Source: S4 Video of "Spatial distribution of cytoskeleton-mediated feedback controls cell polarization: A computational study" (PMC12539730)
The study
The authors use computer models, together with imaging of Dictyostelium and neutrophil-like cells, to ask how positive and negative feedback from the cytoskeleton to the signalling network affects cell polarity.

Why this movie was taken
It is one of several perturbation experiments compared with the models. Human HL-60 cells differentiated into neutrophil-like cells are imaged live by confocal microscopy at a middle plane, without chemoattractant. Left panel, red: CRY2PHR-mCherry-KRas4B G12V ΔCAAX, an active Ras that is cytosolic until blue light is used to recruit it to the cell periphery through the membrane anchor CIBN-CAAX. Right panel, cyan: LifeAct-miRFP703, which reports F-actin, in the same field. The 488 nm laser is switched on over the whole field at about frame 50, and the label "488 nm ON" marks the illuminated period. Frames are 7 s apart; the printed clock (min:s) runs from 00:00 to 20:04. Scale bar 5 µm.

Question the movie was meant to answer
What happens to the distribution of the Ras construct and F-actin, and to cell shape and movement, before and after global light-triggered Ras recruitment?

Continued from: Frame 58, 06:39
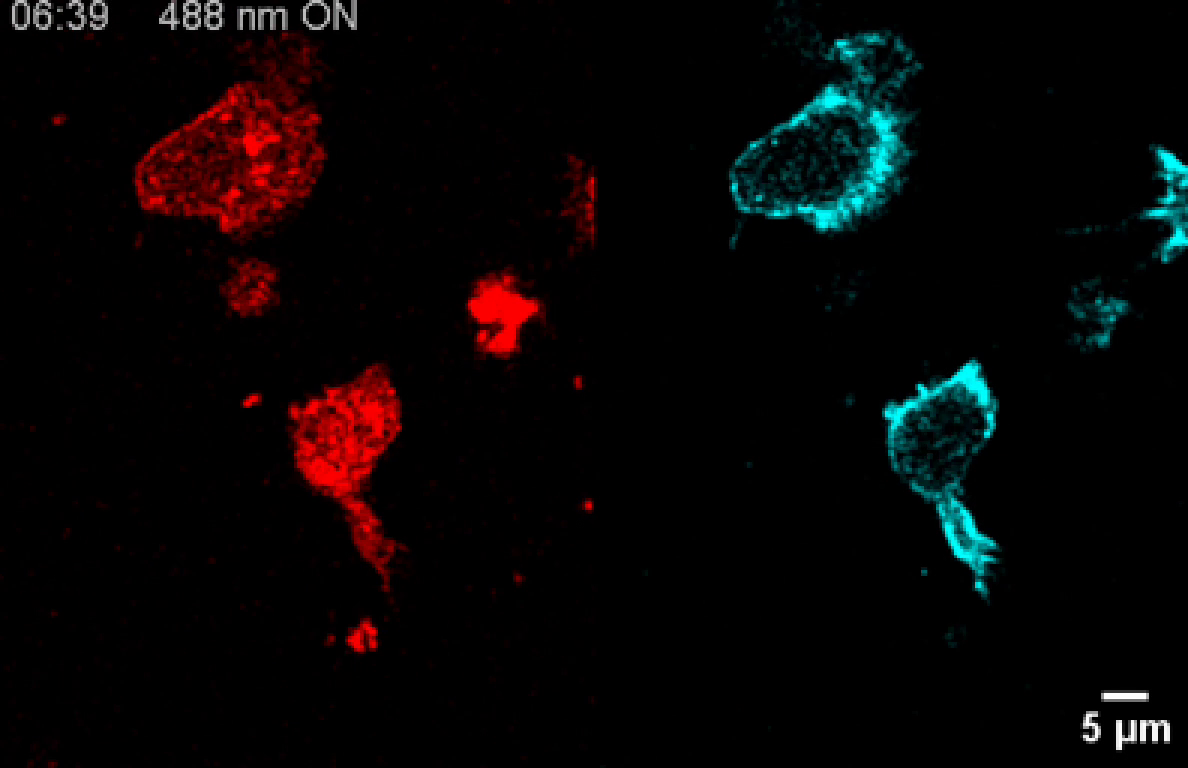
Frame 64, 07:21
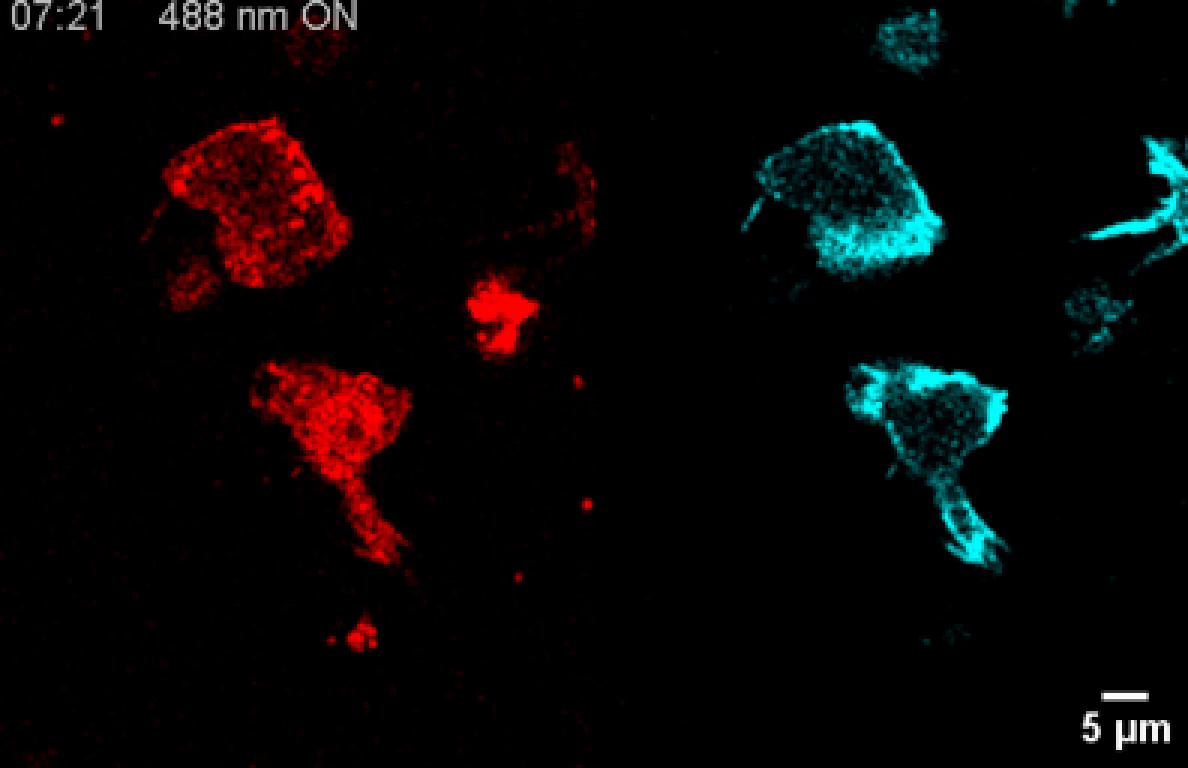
The light has not yet given these cells an all-round front: the upper cell still steers one, while the lower cell's front widens and gains a rival. In the upper cell, dense F-actin shifts from the former leading face to an adjacent side, where a broad lobe advances about 5 µm. The old face keeps its F-actin until about 07:07, then flattens to a thin line within about 14 s. The Ras construct now outlines that cell clearly, its edge nearly twice as bright as its interior, including flanks with little F-actin, and bright clumps lie along the face that has just switched off. So Ras at the periphery is not by itself sustaining dense actin there; local inhibition or contractile cortex may be resisting it.

In the lower cell, a small F-actin bud at the opposite corner grows from about 06:46 into a second lobe, while the main front spreads into a crescent. The cell widens by about 5 µm, to 19–20 µm, but its F-actin-rich tail persists. No Ras rim accompanies this split, and similar splitting preceded illumination, so it is probably spontaneous.

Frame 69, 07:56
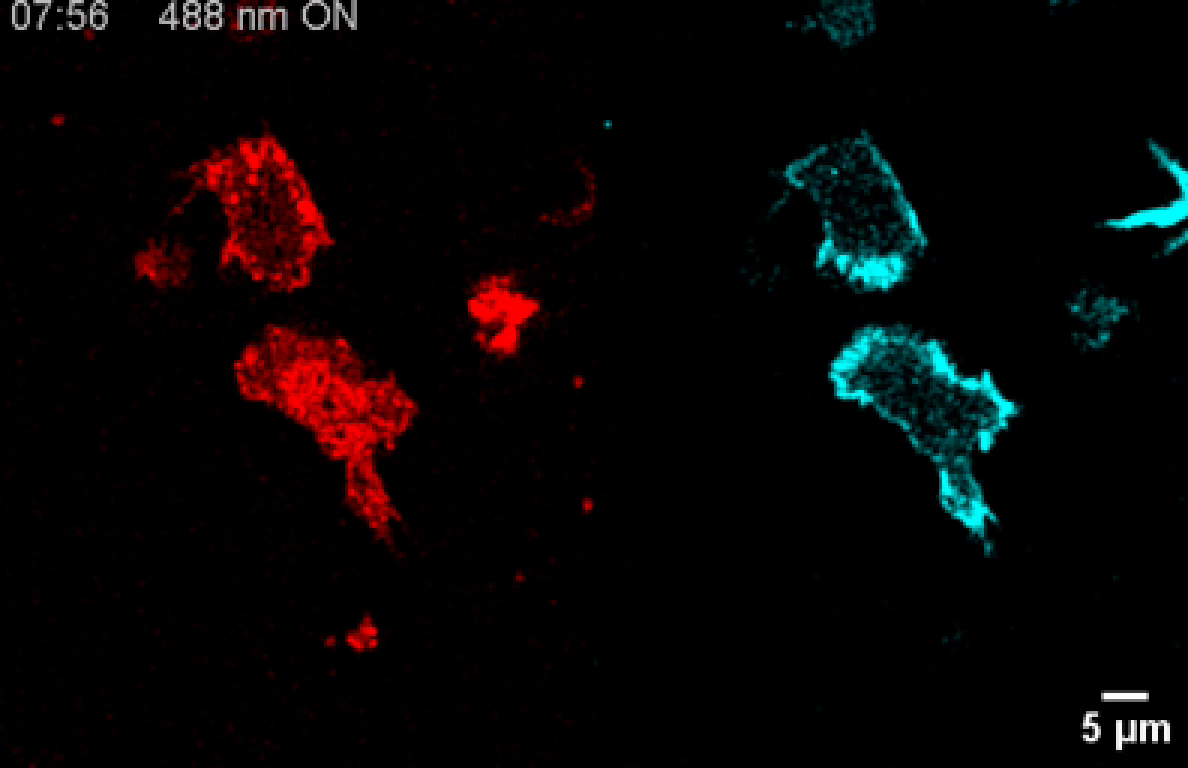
The two cells now respond differently: the upper cell narrows its active front and shrinks in outline, while the lower cell stretches between two strong fronts. In the upper cell, the outer corner separates from the main F-actin band by about 07:35 as a small ruffle, then fades by 07:56. The remaining band narrows from about 14 to 10 µm and advances only 1–2 µm, while the rear corner draws in about 3 µm. The Ras construct gives this cell its clearest rim so far, including flanks and rear with only thin F-actin. Recruited Ras has therefore not yet overcome whatever suppresses protrusion there, perhaps contractile cortex.

The lower cell's newer lobe swells into a rounded, F-actin-edged front and advances about 4 µm. Its rival bulges until about 07:42, then thins to a spiky edge without collapsing. The cell widens to about 21 µm, and its F-actin-rich tail shortens slightly. Ras could be sustaining both fronts, but this cell still lacks a convincing rim, and its earlier split looked similar without light.

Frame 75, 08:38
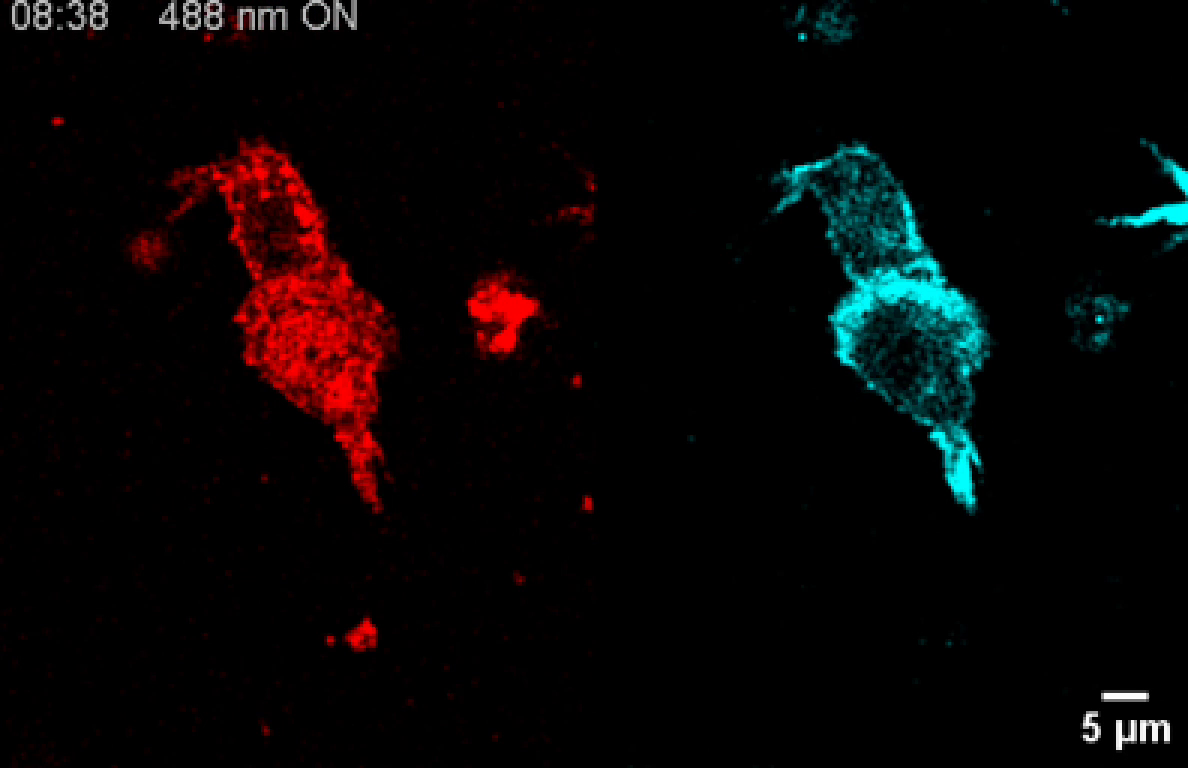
The two fronts meet, and contact now becomes a confounding influence on the Ras experiment. The upper cell condenses its front into a compact F-actin block and advances about 2 µm, reaching the lower cell by about 08:17. Dense actin fills the contact until 08:31; by 08:38 the lower cell's crescent occupies it, while the upper cell keeps only a weak edge and a small loop beside it. The upper front has probably collapsed or been pushed back, although overlapping cells cannot be fully separated in one plane.

The lower cell resolves its competition: the spiky lobe smooths by 08:10 and loses dense F-actin over the next half minute, as actin gathers into one crescent facing its neighbour. That front advances about 5 µm, the cell rounds up, and its F-actin-rich tail tip moves up about 4 µm, probably through contraction.

The upper cell keeps a partial Ras rim with clumps, but the lower still lacks a convincing one. Polarity therefore survives about three minutes of light, with no all-round F-actin front.

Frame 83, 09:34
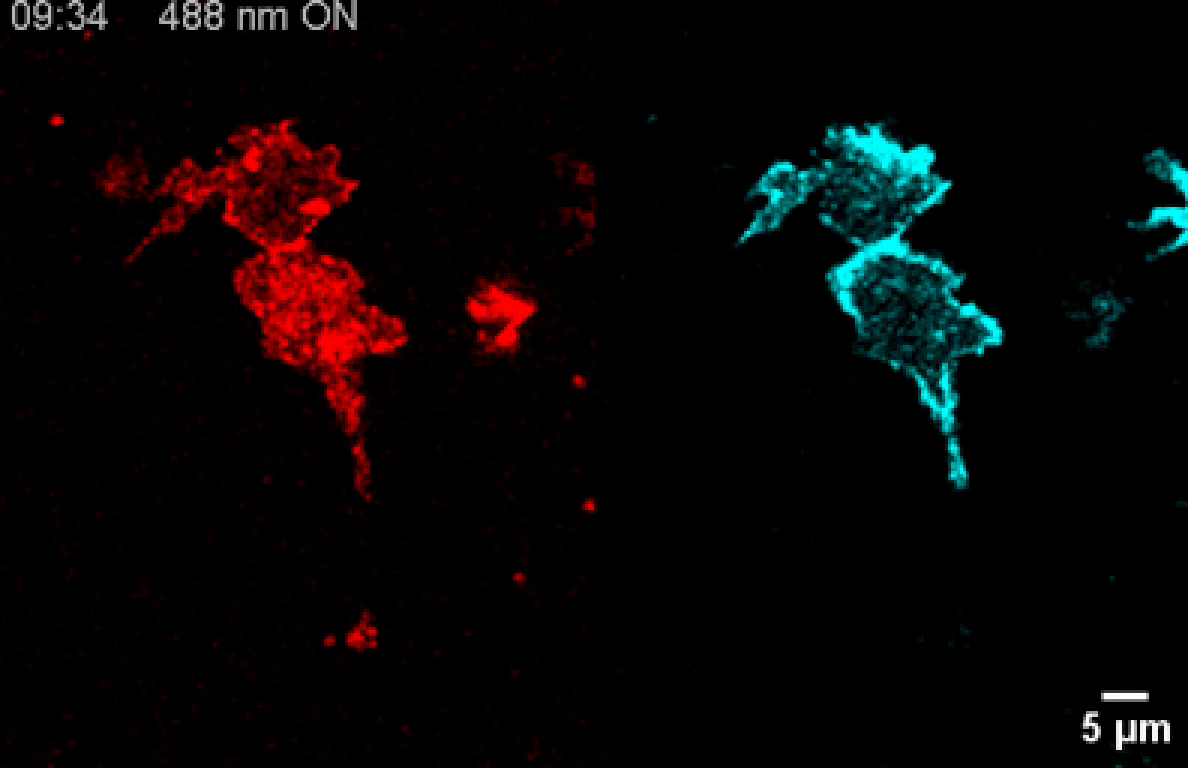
The upper cell now abandons its front at the contact and builds one facing away, while the lower cell only thins its contact front and adds a side lobe. In the upper cell, LifeAct rises sharply through the body from 08:38, peaking by 08:52 at several times its earlier level while the Ras construct there stays level. The rise is therefore not simply thicker cell in focus: the collapsed front has probably released actin, or cortex above or below has assembled it. A Ras-rich lobe then bulges past the old cortical line on the outer flank, and within about 30 s the actin condenses into a ragged front that advances roughly 4–5 µm. The contacting end narrows toward a point, so this cell has largely reversed its axis. Its side strand widens into a small F-actin-edged lobe.

The lower cell starts a side lobe at about 08:45, which extends a few micrometres and sharpens its actin edge by 09:27. Its contact crescent stays thick until about 09:13, then thins as actin shifts to the adjoining corner; the thinning tail follows by about 2 µm.

Contact could locally inhibit Rac or block protrusion, while recruited Ras could make other sites of the upper cell more excitable; timing alone cannot separate these. The upper cell's Ras rim and clumps also occupy actin-poor edges, and the lower cell still shows no convincing rim.

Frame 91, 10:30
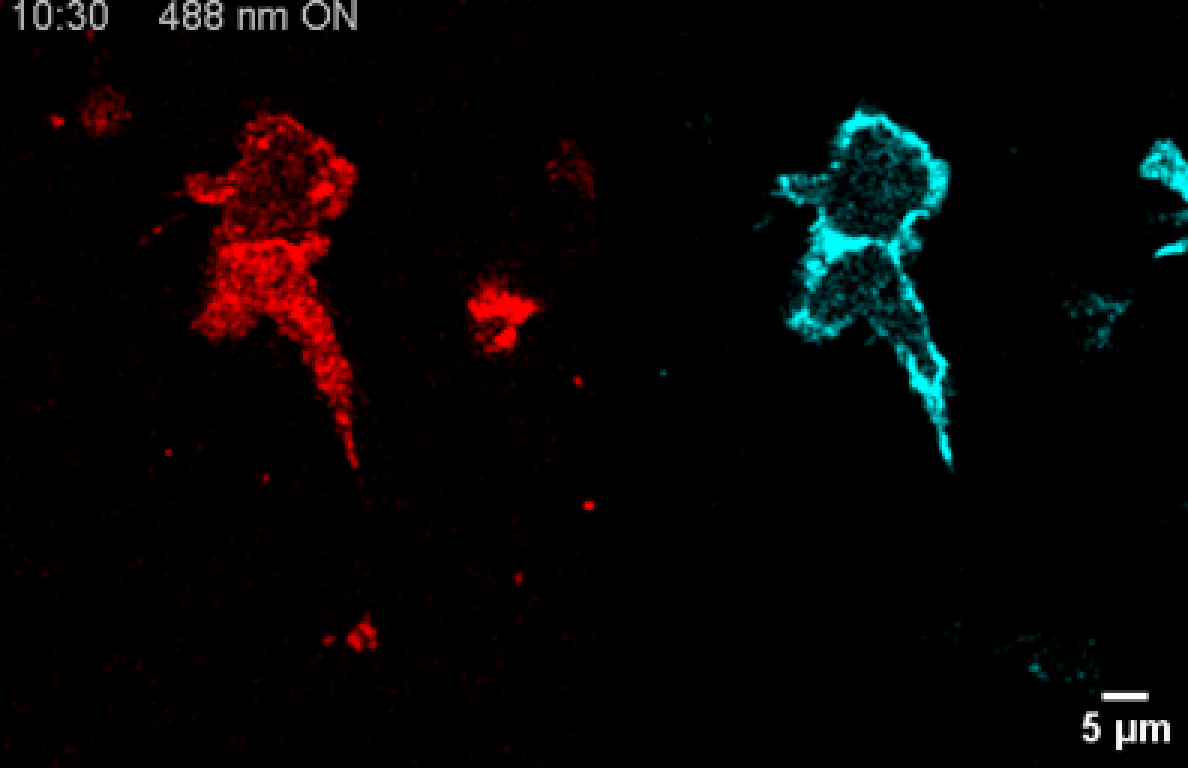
The upper cell now spreads its F-actin around more of its edge, while the lower cell again chooses between two fronts. The upper cell's thick, ragged cap breaks up between about 09:55 and 10:09, then thins into a nearly continuous band over its outer face and one flank. The cell rounds and advances only 1–2 µm, and its side lobe shrinks, leaving a short fibre. The band could be a broadened weak front, as expected if recruited Ras relaxes polarity, or contractile cortex; LifeAct cannot distinguish them. Ras rims this cell, with clumps along the newly actin-rich flank.

The lower cell's side lobe loses dense F-actin by 09:55 and is absorbed by 10:23, while the opposite corner pushes out about 5 µm. The body bends between this front and the persistent F-actin-rich tail, whose tip follows by about 4 µm.

The contact widens and its F-actin thickens from about 09:41, so whatever weakens protrusion there does not keep actin away. Ras brightens along it, but stacked membranes could explain that.

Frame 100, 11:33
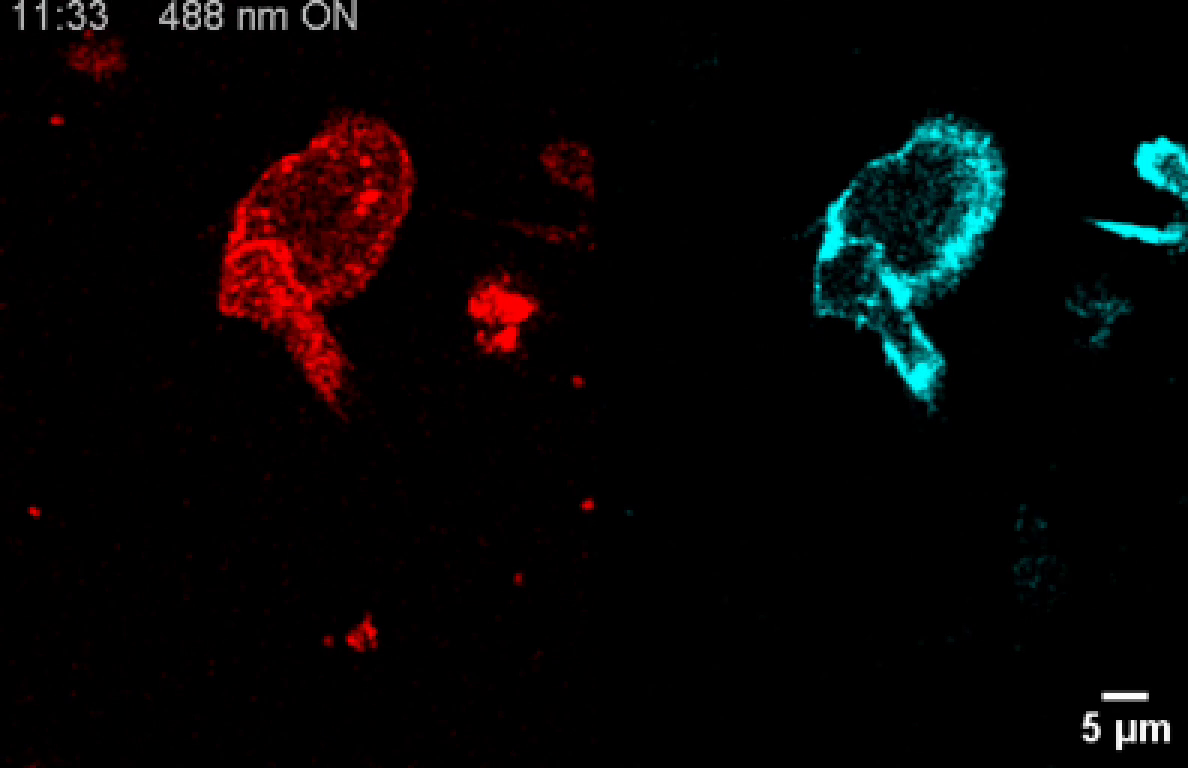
The upper cell now turns part of its thin actin band into one wide front, about six minutes into illumination. The flank thickens from about 10:51 into a fringed crescent and advances roughly 6 µm, while the former cap thins to a line by about 11:12. By 11:33 the crescent is about 33 µm long and covers a little under half of the perimeter, as the cell spreads into a large oval and absorbs its side lobe. This is wide but not unprecedented: before light its own crescent reached about 31 µm at 02:13, and the lower cell's about 42 µm at 04:47. Ras now rims nearly the whole cell, including edges with little F-actin. Recruited Ras may help the front spread sideways, but the size alone does not show it, and a rear still resists.

The lower cell instead contracts. Its tail tip retracts about 7 µm, essentially all by 10:58, leaving a blunt F-actin-rich end, while its corner front dims and draws in, probably through actomyosin tension. The dense contact actin thins, persisting mainly near the upper cell's rear. A cell at the edge of the field shows a new F-actin spike, either extending or entering the plane.

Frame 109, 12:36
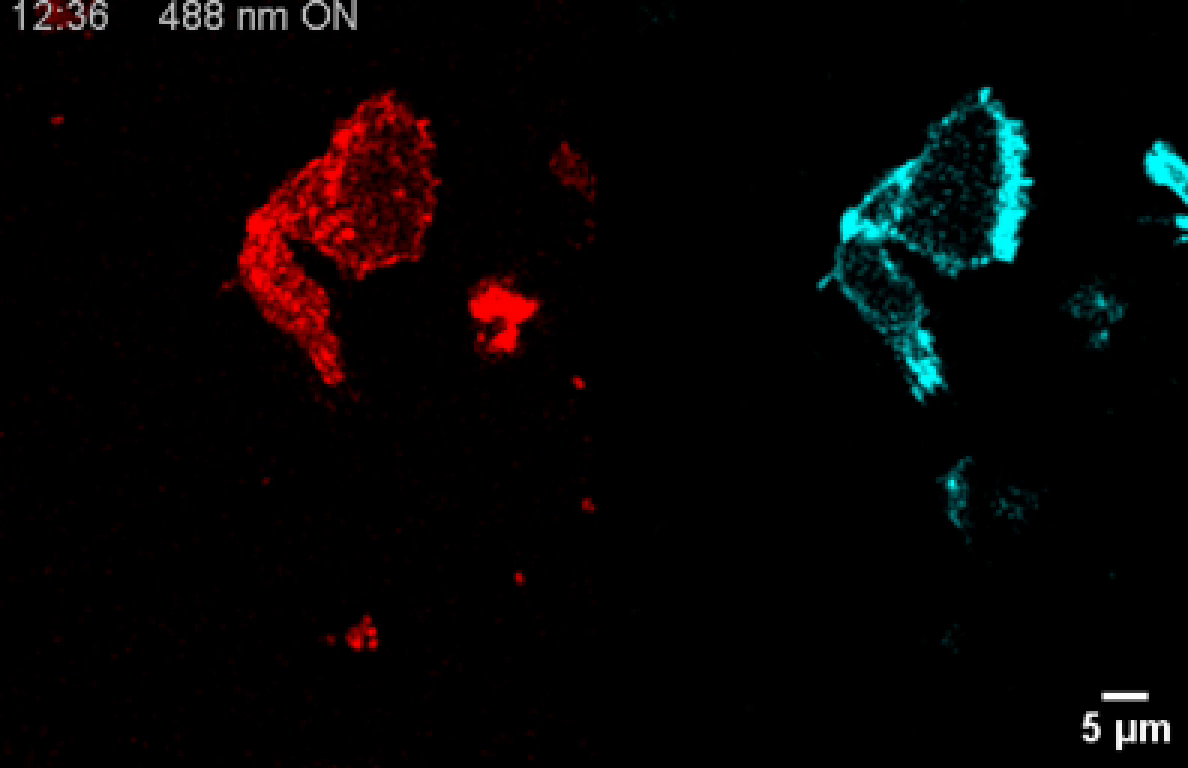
The upper cell now becomes fan-shaped, with one broad front pulling against a tethered rear. Its F-actin crescent withdraws from the side next to the lower cell from about 11:54, opening a gap, and by 12:36 has condensed into a nearly straight, dense band about 16 µm long. This face advances roughly 3 µm while the opposite end tapers, rich in Ras clumps, toward the remaining contact. In Dictyostelium, cells with raised Ras activity switch reversibly between amoeboid and fan-shaped movement [PMC9563996], so recruited Ras may favour this wide front, but tension across the contact could also shape it. Ras still outlines edges lacking dense actin.

At the contact, F-actin flares into spikes by 11:54 and compacts by 12:08, probably because adhesion resists separation. It then shrinks to a bright point from which an F-actin-edged loop grows along the upper cell's flank. Ras signal as bright as the lower cell's body fills the loop, which joins that body at the bright point, so it is probably the lower cell starting a new front over its neighbour's flank. The lower cell lengthens as its blunt corner draws in, leaving a short spike, and its tail F-actin resolves into parallel streaks, probably contractile bundles or retraction fibres.

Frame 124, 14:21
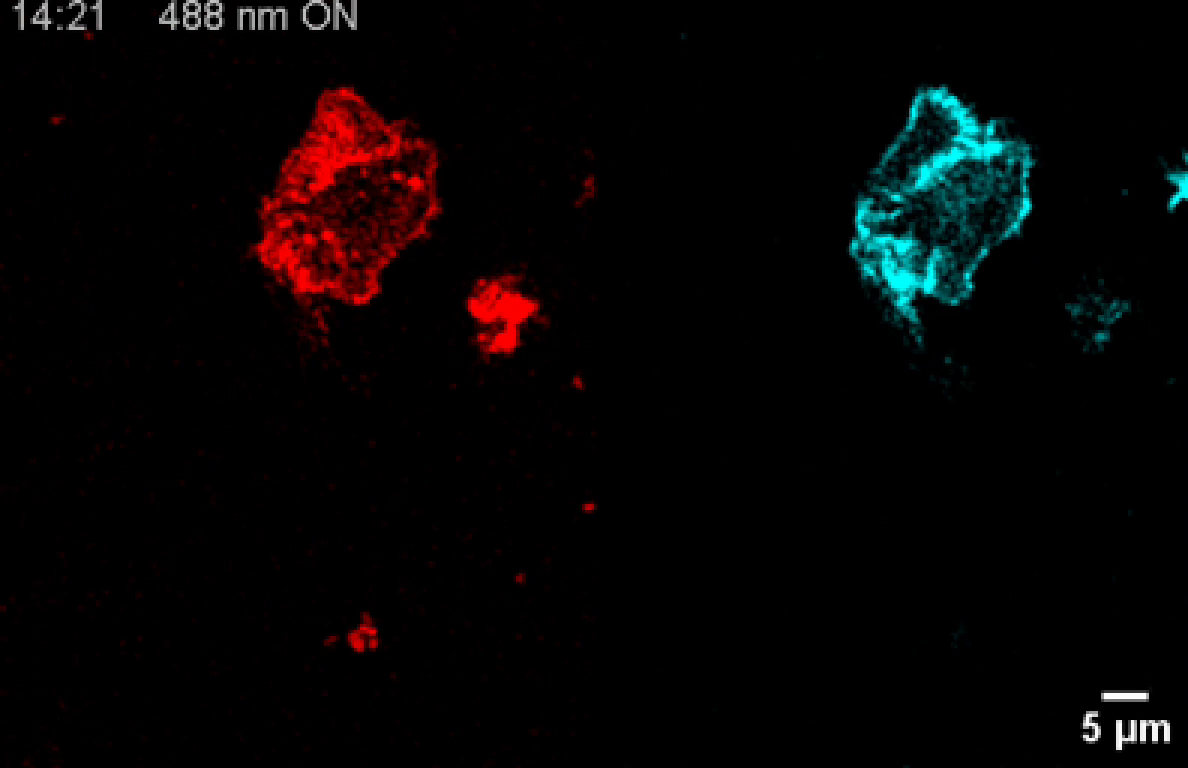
The upper cell loses its broad front, then makes several short-lived ones, more than eight minutes after Ras recruitment began. Its dense band thickens by 12:50 but collapses by 13:11 to one corner. There, F-actin and Ras form paired loops, the larger about 5 µm across, which close into a compact tip by 13:46; folded ruffles or macropinocytic cups are likely, though uptake is not visible. As the loops close, LifeAct rises through the body again, about fivefold between 13:25 and 13:53 with Ras there unchanged. The tip then loses dense actin and retracts about 5 µm while ruffles grow on two other sides. As at 08:52, losing one front comes with a rise in body actin and then new protrusions. Recruited Ras could favour this excitability, but contact remains a confounder.

The lower cell probably crawls along its neighbour. Its Ras-bright, F-actin-edged lobe, continuous with its body, extends along the upper cell's flank by 8–9 µm, while its tail draws in steadily by about 7 µm, to a short fibrous remnant. Overlapping membranes now obscure the cells' individual Ras rims.

